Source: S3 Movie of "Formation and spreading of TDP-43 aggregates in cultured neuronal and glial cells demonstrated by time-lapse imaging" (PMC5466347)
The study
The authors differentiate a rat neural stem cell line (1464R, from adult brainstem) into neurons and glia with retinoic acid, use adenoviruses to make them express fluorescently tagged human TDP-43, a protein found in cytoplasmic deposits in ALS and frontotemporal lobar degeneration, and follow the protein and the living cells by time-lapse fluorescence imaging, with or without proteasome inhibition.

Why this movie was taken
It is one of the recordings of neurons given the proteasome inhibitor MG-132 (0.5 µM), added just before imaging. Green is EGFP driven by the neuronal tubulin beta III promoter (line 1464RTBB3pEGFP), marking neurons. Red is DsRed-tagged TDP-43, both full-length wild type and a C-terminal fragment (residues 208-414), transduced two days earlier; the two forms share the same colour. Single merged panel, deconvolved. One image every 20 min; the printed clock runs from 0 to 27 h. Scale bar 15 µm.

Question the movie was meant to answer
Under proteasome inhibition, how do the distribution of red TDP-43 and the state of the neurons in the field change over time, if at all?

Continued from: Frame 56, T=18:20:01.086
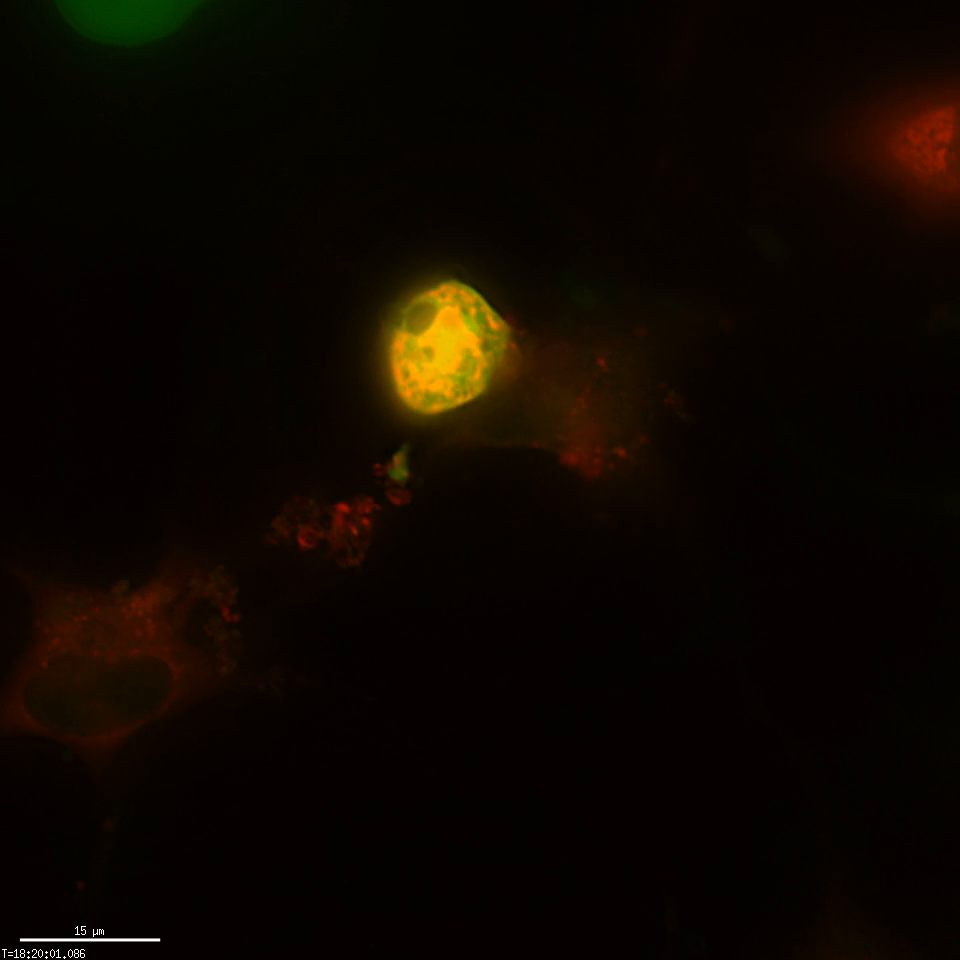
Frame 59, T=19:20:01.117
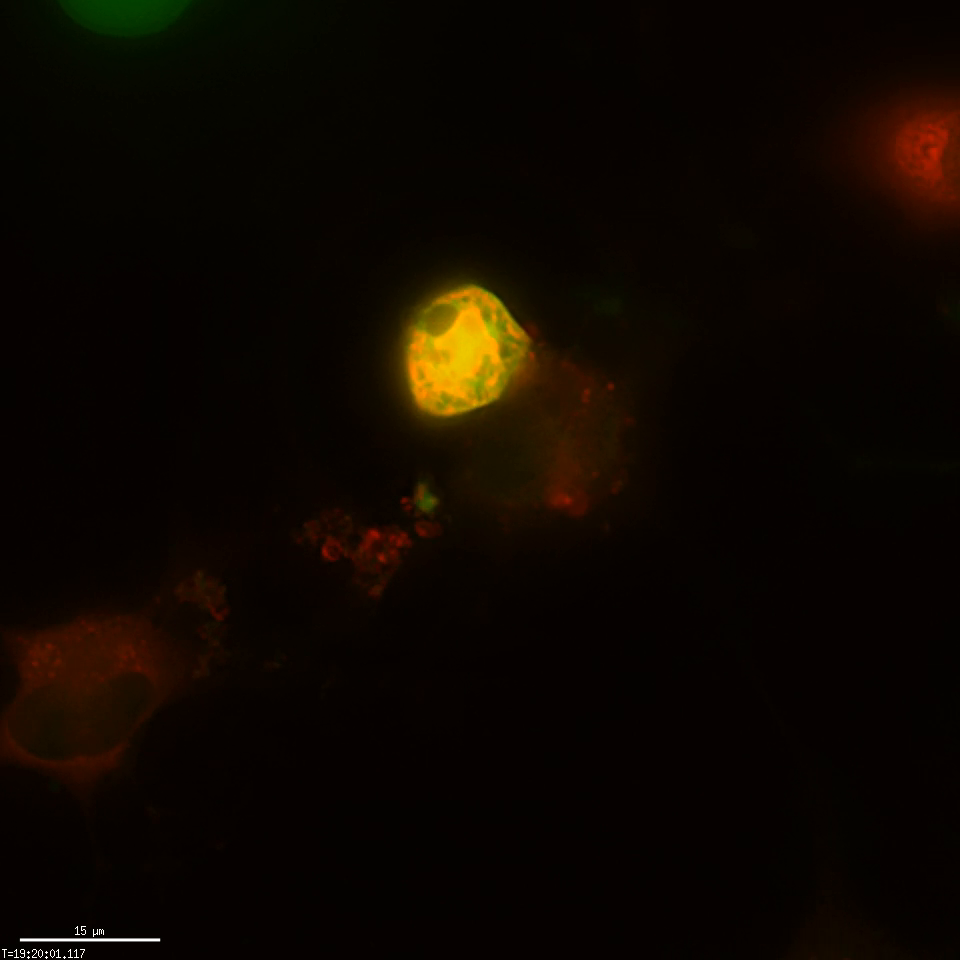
The neuron changes little: it remains a rounded, unruptured body with strong EGFP, while the living dim cell beside it reorganises. The neuron's net shift is only about 2 µm, and its flank is drawn into a sharper point facing the dim cell, so some attachment there probably persists. The smooth, label-poor compartment flattens slightly but stays, fitting a stable vacuole better than one still swelling. TDP-43 keeps the same arrangement, a bright irregular core with clumps and strands between the smaller spaces around it.

Between 18:40 and 19:00 the dim cell loses its taut, concave edge. By 19:20 its outer TDP-43 puncta have drawn inward, its DsRed-rich bodies lie about 5 µm nearer the debris side, and a label-poor oval, probably its nucleus, emerges. This suggests adhesion release followed by movement. The neurite debris shifts some 3-4 µm as a group, so an unlabelled cell or the dim cell's margin may be carrying it; engulfment is not shown. The granular neighbour's nucleus moves away by 3-4 µm, confirming continued motility.

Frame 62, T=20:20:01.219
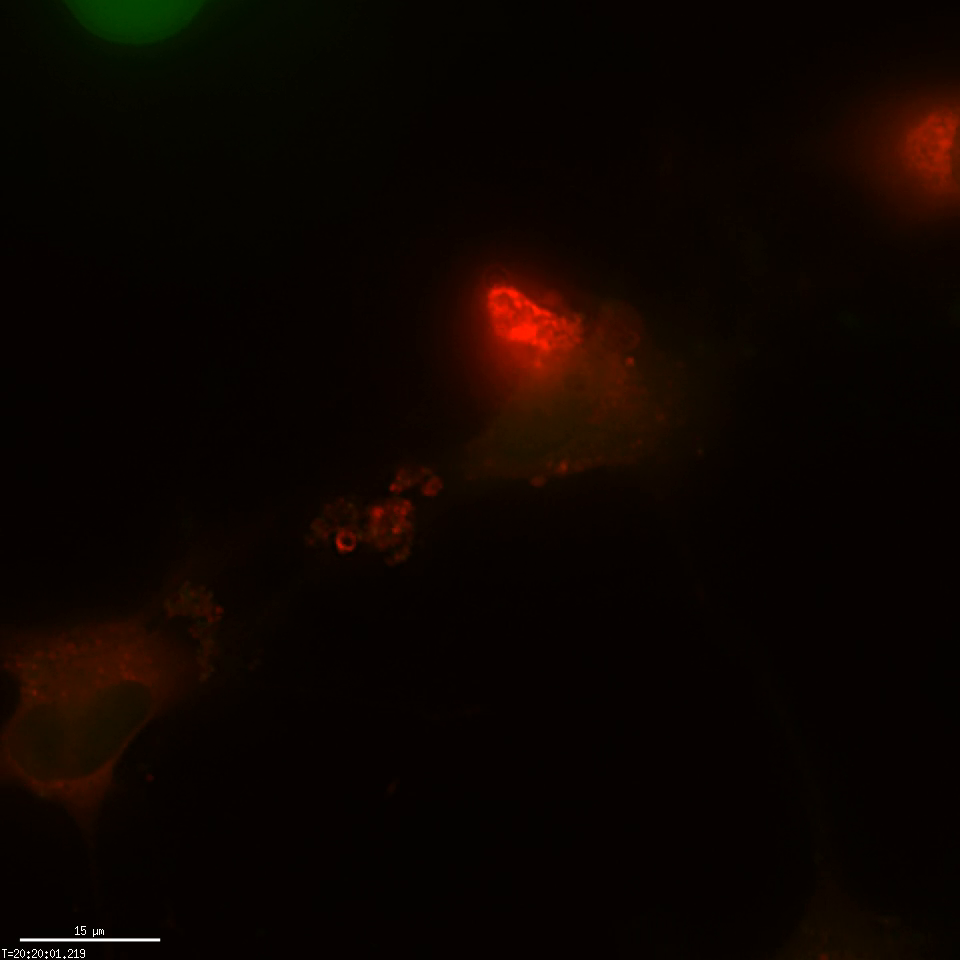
The neuron has now died by lysis: its plasma membrane probably ruptures between 19:40 and 20:00, ending the long unruptured phase. Over 80% of the EGFP leaves the soma within one 20-minute interval, while the distant EGFP-positive cell keeps its signal, so this is not an imaging failure or gradual bleaching. Soluble EGFP probably leaked out; engulfment with acid quenching is less likely, as the whole soma dims so quickly.

Most TDP-43 stays behind as a network of strands around an irregular bright core, and the DsRed visible in and around the soma falls by only about a fifth, so much of it is probably aggregated or bound to insoluble material, although DsRed's tendency to form tetramers could aid retention. The core was already the brightest DsRed before rupture and survives the loss of EGFP, so it is rich in TDP-43 and not just an effect of cell thickness; whether it is nuclear is unknown. By 20:20 the remnant collapses to a wedge about 10 µm long, shifts some 7 µm toward the dim cell, and loses its large vacuole-like space.

The neurite fragment beside the debris also loses EGFP, supporting leakage there too. The dim cell spreads with a taut lower edge against the remnant, possibly pulling it; engulfment is not shown.

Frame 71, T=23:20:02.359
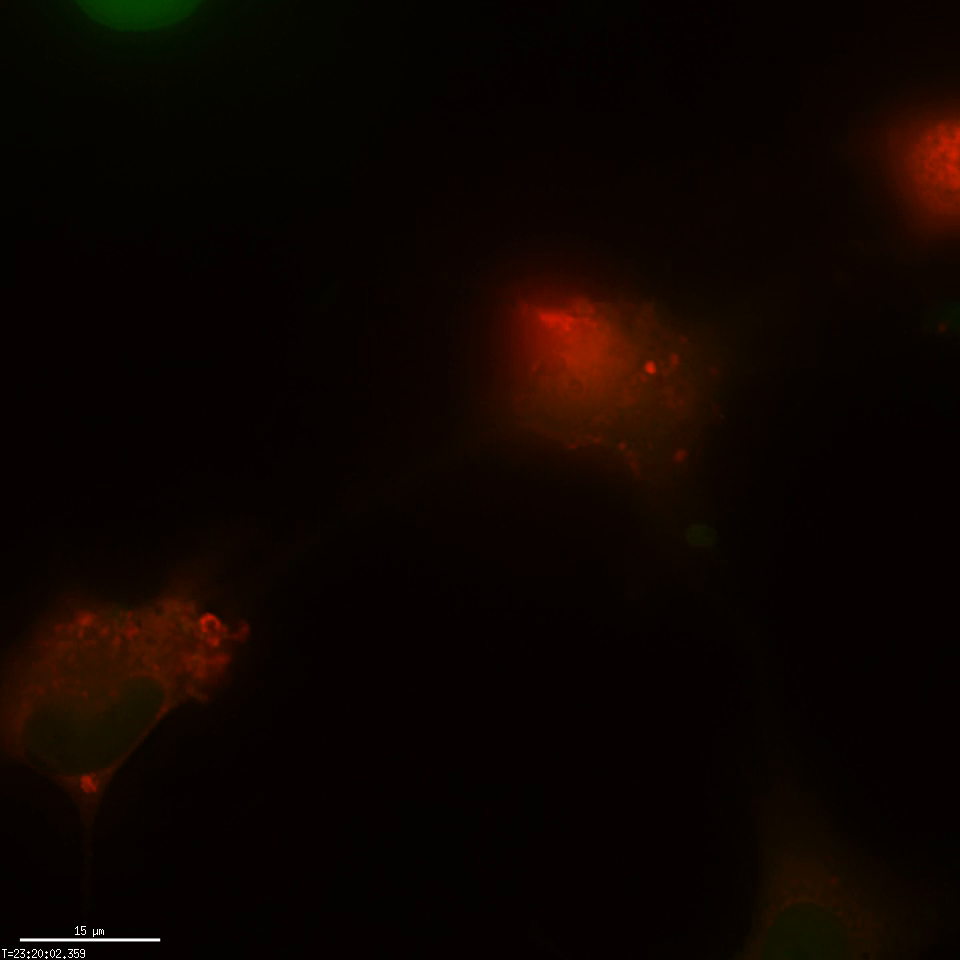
The surviving cells now appear to be gathering up the dead neuron's remains. The neurite debris travels about 17 µm to the granular neighbour, while that cell's nucleus moves only 1-2 µm. It arrives as a compact, TDP-43-rich cluster at the cell margin, its ring-like vesicle still recognisable. Actin-driven traction by the neighbour probably hauls it in, which weakens my suggestion that the dim cell was carrying it; uptake is plausible but not shown.

A bright TDP-43 cluster also appears inside or against the neighbour by 21:20 and lies at the base of its lower process from 21:40. It could be an aggregate or a lysosome holding ingested material, but the cell remains unfragmented, with a nucleus still poor in TDP-43.

The neuron's insoluble remnant stays compact until about 23:00, then within 20 minutes shifts over the dim cell and blurs to a streak. The DsRed summed over the remnant and the dim cell stays nearly constant, so degradation is not detectable; the remnant has probably been lifted out of focus or drawn over or into that cell, whose own DsRed puncta become more distinct.

A third EGFP-poor cell with faint TDP-43 granules also moves in at the field's edge, its long process already reaching toward the dim cell.

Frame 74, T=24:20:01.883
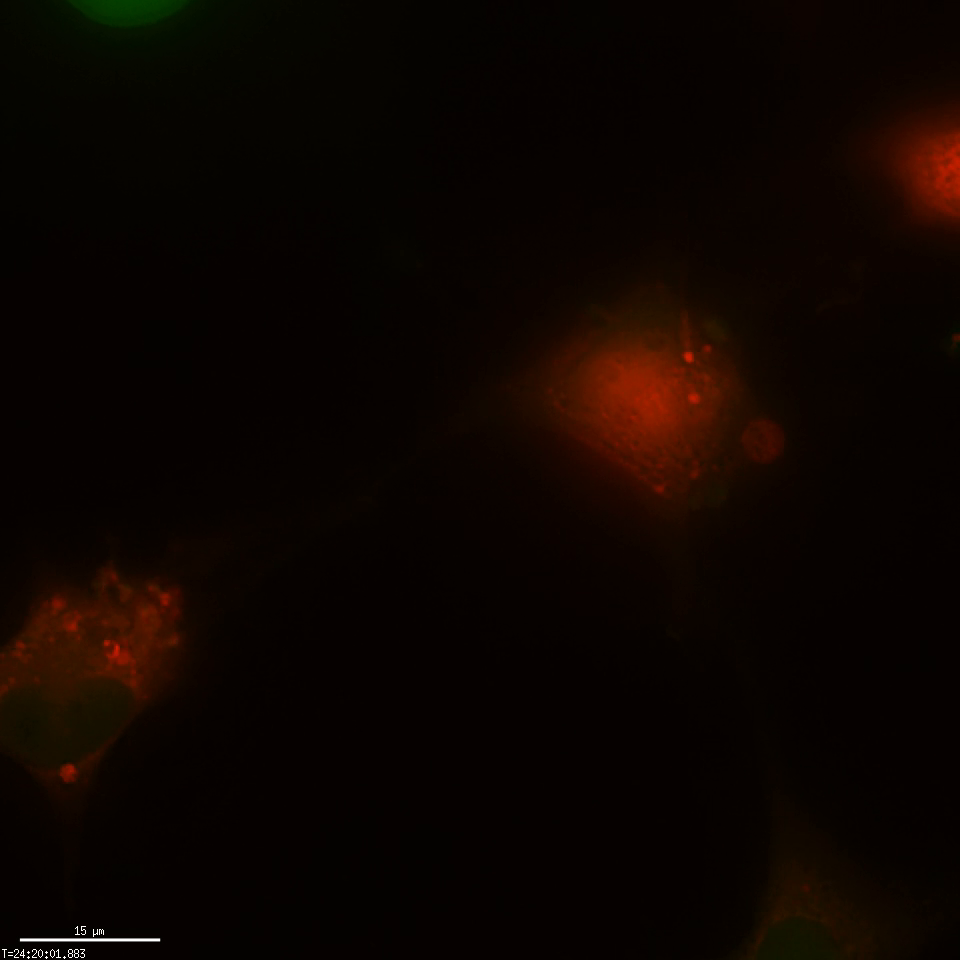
The granular neighbour now probably engulfs the neurite debris. At 23:40 its nucleus has backed off about 2-3 µm while the debris cluster stays put on a drawn-out margin. By 24:00 the cluster lies within the cell's outline and by 24:20 about 10 µm closer to the nucleus, with a broken ring that is probably the earlier vesicle. Actin-driven uptake followed by transport toward lysosomes fits, though debris riding on the surface would look similar. The cell's TDP-43 bodies look larger, so ingested material may now be mixed with its own. It remains unfragmented, with a TDP-43-poor nucleus, and a faint process now runs between it and the dim cell.

The dim cell contracts or thickens beneath the dead neuron's remnant: between 24:00 and 24:20 the haze moves about 10 µm over its body, the bright streak disappears, and its lower edge becomes taut and finely granular, while the summed DsRed does not fall. The cell may be drawing the remnant over itself, but uptake remains unproven. A smooth, DsRed-containing sphere about 5 µm wide stands clear of its margin and moves outward by 24:00. A sphere of the same look and size had rested against this cell since the neuron broke up, so it is more likely loosened neuronal debris than a new bleb or a sign of stress.

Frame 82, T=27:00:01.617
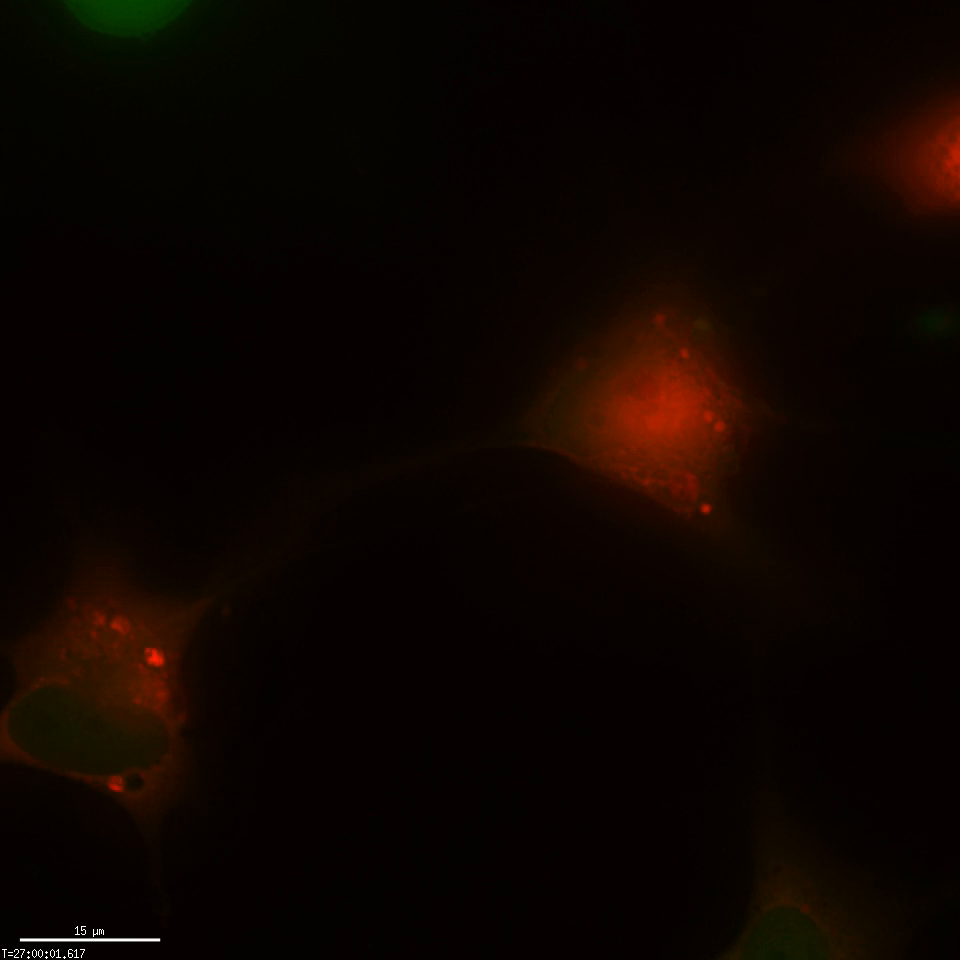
The survivors stay alive, spread and joined 7 h after the neuron lysed, still under the same proteasome block. The thin process linking the granular neighbour to the dim cell becomes clearer and taut, the third cell at the field's edge keeps its own process toward the dim cell, and concave margins mark the granular and dim cells, as expected of living cells pulling on adhesions.

The DsRed-containing sphere drifts about 13 µm away by 25:40, then reverses after 26:00. It deforms against the dim cell's edge at 26:40, and by 27:00 a similar body lies within that corner. Recapture by a retracting process, perhaps phagocytosis, fits; surface attachment is possible. The neuron's hazy remnant stays over the dim cell and moves with it, without measurable loss of DsRed, so it is attached or taken up but has not been visibly degraded.

In the granular neighbour, the debris cluster condenses into a bright TDP-43 body that moves with the cell, favouring uptake. Its other puncta become fewer and more discrete, through fusion, degradation or flattening. A small vacuole appears beside the lower body. Its nucleus remains intact and TDP-43-poor, so granular cytoplasmic TDP-43 has not killed this cell within 27 h.

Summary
TDP-43 is a mainly nuclear RNA-binding protein. Its 208-414 fragment lacks the nuclear localization signal; in other cells proteasomes help clear both forms [PMC3953816], and MG-132 blocks them. At 0 h the EGFP-positive neuron was spread, with DsRed-TDP-43 concentrated in its nucleus and sparse cytoplasmic puncta. By about 7 h its total DsRed had risen some 2.5-fold while EGFP held steady. The nucleus gained too, but the cytoplasm gained more, so nuclear preference was lost; the rise then levelled off. Meanwhile the soma repeatedly lost adhesions, shifted and compacted. Blebbing was evident by 11:00 and briefly subsided at 12:00; then the neurites broke into beads (12:40) and the soma became a rounded, probably vacuolated body, with a bright TDP-43 core among clumps from 14:00. Its EGFP vanished between 19:40 and 20:00, so its membrane probably ruptured, leaving a TDP-43-rich remnant. The slow course, with late rupture, fits apoptosis followed by secondary lysis, but no death marker was imaged. Two EGFP-poor neighbours carrying granular TDP-43 stayed alive to 27:00, and the granular one probably took up debris.

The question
Partly answered. In the one neuron followed throughout, TDP-43 went from mainly nuclear with small puncta (0 h) to raised signal in the whole cell with no nuclear preference and perinuclear clusters (7-10 h), then to a bright core and clumps in a rounded soma (14:00-19:40). The neuron retracted, blebbed, fragmented its neurites and probably lysed. TDP-43 build-up preceded degeneration, and no single dominant inclusion was seen before blebbing, so the order does not prove cause. True nuclear loss is uncertain because the nucleus became unidentifiable after rounding. In the companion recording without MG-132, DsRed in EGFP-positive cells changed little over 20 h and most neurons kept TDP-43 nuclear; with MG-132 it climbed steeply and collected beside nuclei. This supports a drug effect, but each is one field. One heavily loaded neuron without MG-132 also shrank and lost its EGFP at about 26-30 h, so MG-132 is not required for such a death. This movie cannot separate full-length protein from fragment, or exclude continuing expression, adenovirus or light damage.

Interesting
1. Neighbours may clear, and perhaps acquire, the neuron's TDP-43. Debris reached the granular neighbour by 23:20, lay inside its outline by 24:20 and later moved with it. The main remnant came to lie over the dim cell with no measurable loss of DsRed, so gathering is likely but degradation is not shown. Test with differently tagged donor and recipient cells, a membrane dye, lysosomal markers and z-stacks.

2. TDP-43 outlasted EGFP at rupture: over 80% of EGFP left the soma in one interval, against about a fifth of DsRed. Much TDP-43 was probably bound or aggregated; I am confident of retention, less of aggregation, since DsRed can form tetramers and the tag's variant is not stated here. A cell in the companion MG-132 recording likewise lost EGFP in one interval and kept a DsRed mass. Test with a monomeric tag, DsRed alone, detergent extraction and photobleaching recovery.

3. Two EGFP-poor neighbours survived with cytoplasmic TDP-43, and the granular one's nucleus was poor in TDP-43. Glia or immature cells may tolerate this load better, or may have received less toxic doses or mainly fragment. The survival is clear, the explanation speculative. Test by identifying cell types, tagging the two forms in separate colours, measuring expression and comparing survival across many cells with and without MG-132.

